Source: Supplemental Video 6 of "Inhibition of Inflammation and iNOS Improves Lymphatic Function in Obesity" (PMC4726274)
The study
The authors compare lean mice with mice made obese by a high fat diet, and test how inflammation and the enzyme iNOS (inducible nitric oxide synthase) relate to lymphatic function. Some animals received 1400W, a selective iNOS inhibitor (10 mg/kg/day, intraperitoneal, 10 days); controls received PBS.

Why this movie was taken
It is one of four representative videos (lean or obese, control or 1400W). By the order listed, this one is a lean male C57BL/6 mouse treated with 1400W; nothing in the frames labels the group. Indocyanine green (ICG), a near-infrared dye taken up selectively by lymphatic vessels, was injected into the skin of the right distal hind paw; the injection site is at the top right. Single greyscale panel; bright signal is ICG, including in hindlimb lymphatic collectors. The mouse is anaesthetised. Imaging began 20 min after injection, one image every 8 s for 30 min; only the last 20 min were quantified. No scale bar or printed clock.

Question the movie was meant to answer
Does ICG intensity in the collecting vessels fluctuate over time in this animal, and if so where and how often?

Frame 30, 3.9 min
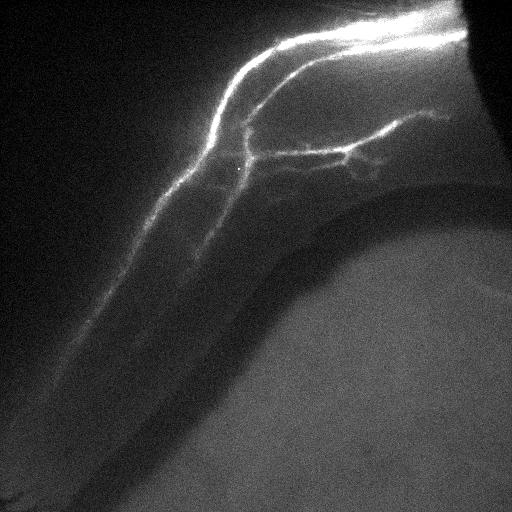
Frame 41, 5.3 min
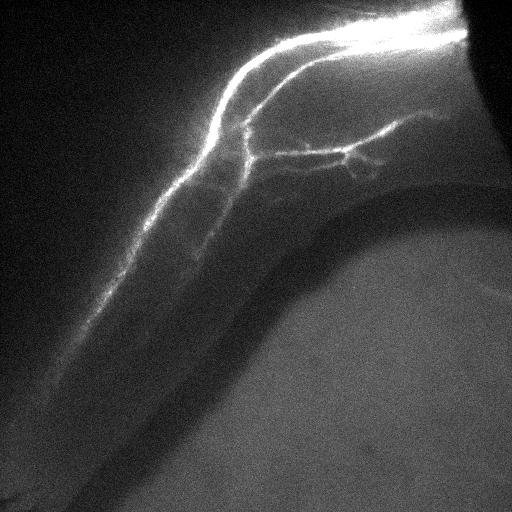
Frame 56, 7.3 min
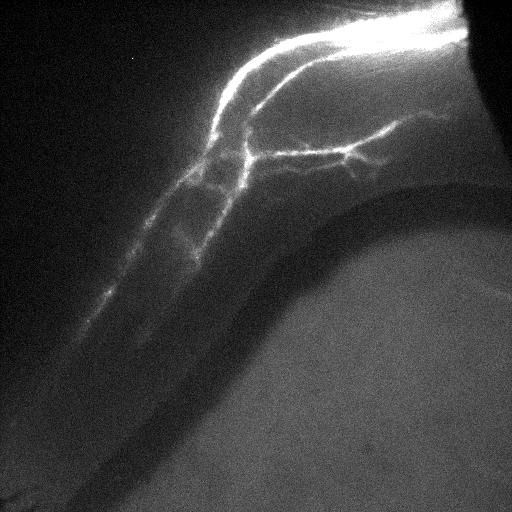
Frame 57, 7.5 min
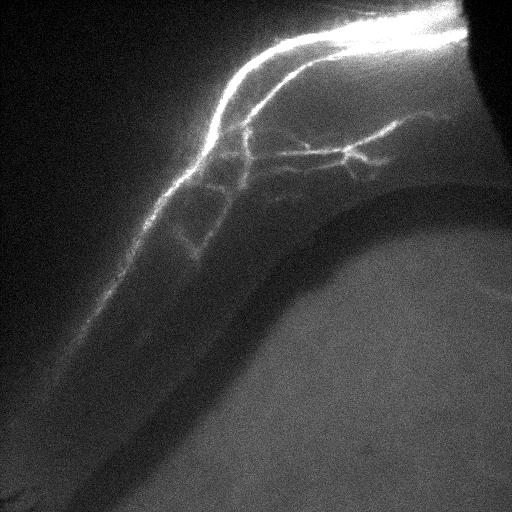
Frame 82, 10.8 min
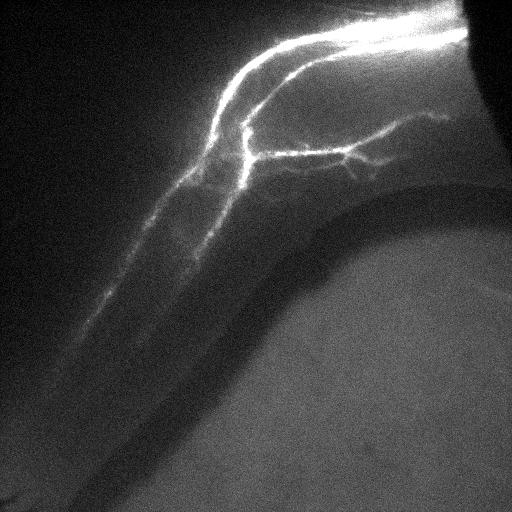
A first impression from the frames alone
The junction segment contracts only on some beats of its downstream neighbour, as in intermittent conduction. The notes record junction narrowing at 3.6, 5.1, 7.5, 9.1, 11.7 and 13.3 min, roughly 90 to 160 s apart, while the segment just proximal empties about every 35 to 65 s. On most beats the junction stays full and ends abruptly, so activity stops near one place; on some beats the junction and side-branch end empty too, as at 5.1 and 7.5. Established knowledge: contraction spreads through electrically coupled lymphatic muscle, and branch points can impose an electrical load. Inference: the junction may conduct only every second or third beat, or may fire only when stretched past a threshold. Brief junction beats could be missed at 8 s sampling.

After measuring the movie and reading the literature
Neighbouring lymph vessel chambers beat out of step
In one mouse leg, a lymph vessel chamber at a branch point emptied 8 times in 30 minutes while the chamber just beyond it emptied about 26 times, with a sharp stop at one fixed spot between them that looks like a closed valve.

The cause could not be tested: at 8 s per frame, with no calcium, voltage, pressure or visible valve, this movie shows which segments empty and when, not why. The claim is limited to one vessel in one mouse.

Lymph collectors are chains of pumping chambers, lymphangions, divided by one-way valves. The first reader proposed that a chamber at a branch point contracts only on some beats of the chamber just proximal to it. The observation holds. Straightened-vessel kymographs show 8 junction emptyings against about 26 proximal ones. At 22 of 26 proximal beats the junction has no beat within one frame. Its lower end brightens at all 22, by 15 % or more at 10, and the bright column stops at one place, 107 +/- 1.5 px along the path. A closed valve would give this, but the valve is inferred. Drift and duplicated frames are excluded, and slow refilling makes missed full-size beats unlikely. The side-branch end is a looser partner: it dips at 5 of 8 junction beats and at two other times.

The explanation fares less well. There is no fixed ratio: 7 junction to 14 proximal beats up to frame 101, then 1 to 12. Three of 8 junction beats share a frame with a proximal beat, not clearly above chance (p = 0.09), though unseen beats leave conduction from the proximal side possible. Six of 8 follow a parallel-collector beat by one frame (p = 0.004), yet 23 of 29 such beats are not followed; 3 of 8 follow the vessel's own upstream segment. The next proximal beat comes 4-6 frames after 7 of 8 junction beats (p = 0.018 with the exception left out). These lags were chosen after inspection and are leads. A filling threshold is not supported, though dye brightness is an imperfect measure of volume.

The best account is two chambers with separate pacemakers and patchy coupling across a valve. Out-of-step neighbours appear in 2 of 5 other movies: S1 (r = -0.61) and S2 (r = -0.26). They do not in S8 (r = 0.67) or noisy S5 (r = 0.53); S7 is uninformative. The intermittent joining repeats in none. Two movies without 1400W show dissociation, so the drug is not required for it.

The source paper counts peaks per minute; Figures 4 and 8 and the supplement text do not compare segments. Its authors drop the first 10 min because handling stimulates pumping, which may explain part of the late silence. The nearest opened paper, PMC7600536, already describes weak coupling at valves and pressure-recruited pacemakers. What remains is an in vivo branch-point example, a new case of a known kind.

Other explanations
1. Intermittent conduction from the proximal segment into the junction (the first reader's reading), about 0.2. For: 3 of 8 junction beats share a frame with a proximal beat, 5 of 8 fall within one frame if the weak frame-68 and frame-99 dips are accepted. Against: coincidence is not clearly above chance (p = 0.09); no fixed ratio (7:14 up to frame 101, then 1:12); beats 28, 89 and 177 have no detected proximal dip within one frame. Eight-second sampling cannot exclude unseen proximal beats, so this is not ruled out.
2. Junction fires past a filling threshold, about 0.07. Against: it often sits full for many frames, fill before linked beats (805-1266 units) overlaps fill before unlinked ones, and it is brightest when nearly silent. Limits: brightness mixes volume with dye concentration, and saturation hides detail; late overdistension is not excluded.
3. Fading of stimulation from positioning the animal, about 0.5 as a contributor to the late silence; the authors dropped the first 10 min for this reason. Does not explain the earlier mismatch.
4. Passive drainage or outside compression, about 0.08. Against: emptying is local, sharply bounded and fast, with no tissue motion.
5. Display, drift or duplicated-frame artefact, below 0.03.

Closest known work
Nearest: PMC7600536 (opened), mouse popliteal lymphatics. Same: weak muscle coupling at valves; raised downstream pressure closes a valve and recruits new pacemakers even in control vessels; control vessels can show a second, less dominant site. Differs: control vessels were mostly entrained, in vivo waves travelled at least 3 mm, and isolated segments were unbranched. Left as new: an in vivo example at a branch point, in one vessel.
PMC12148206 (opened): states variable entrainment between adjacent lymphangions, citing older papers not opened here; imposed flow stopped many waves in isolated unbranched rat vessels.
PMC10692214 (opened): model paper citing early data that one lymphangion can contract while its neighbour is in diastole.
PMC4742072 (search hit only, not opened): models coordination in branched networks.

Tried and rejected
Rejected: drift, duplicated or blended frames. Rejected as a full account: full-size beats missed between frames. Not supported: filling threshold; fixed 2:1 or 3:1 ratio.
Went against my reading: S8 and S5 neighbours co-beat (same-frame 6 of 11 and 3 of 8; r = 0.67, 0.53), and at their downstream-only beats the upstream part also dimmed (-14.8 % and -8.5 %). Proximal beats are not fully independent of collector 1: 7 fall five frames after a collector-1 beat (3.34 expected, p = 0.04, one of nine lags).
Failed: dip counting in S2 (0 dips on one side), so correlation was used. Two upstream dips in S1 (frames 179, 200) coincide with whole-vessel dimming in the kymograph and are not taken as contractions.

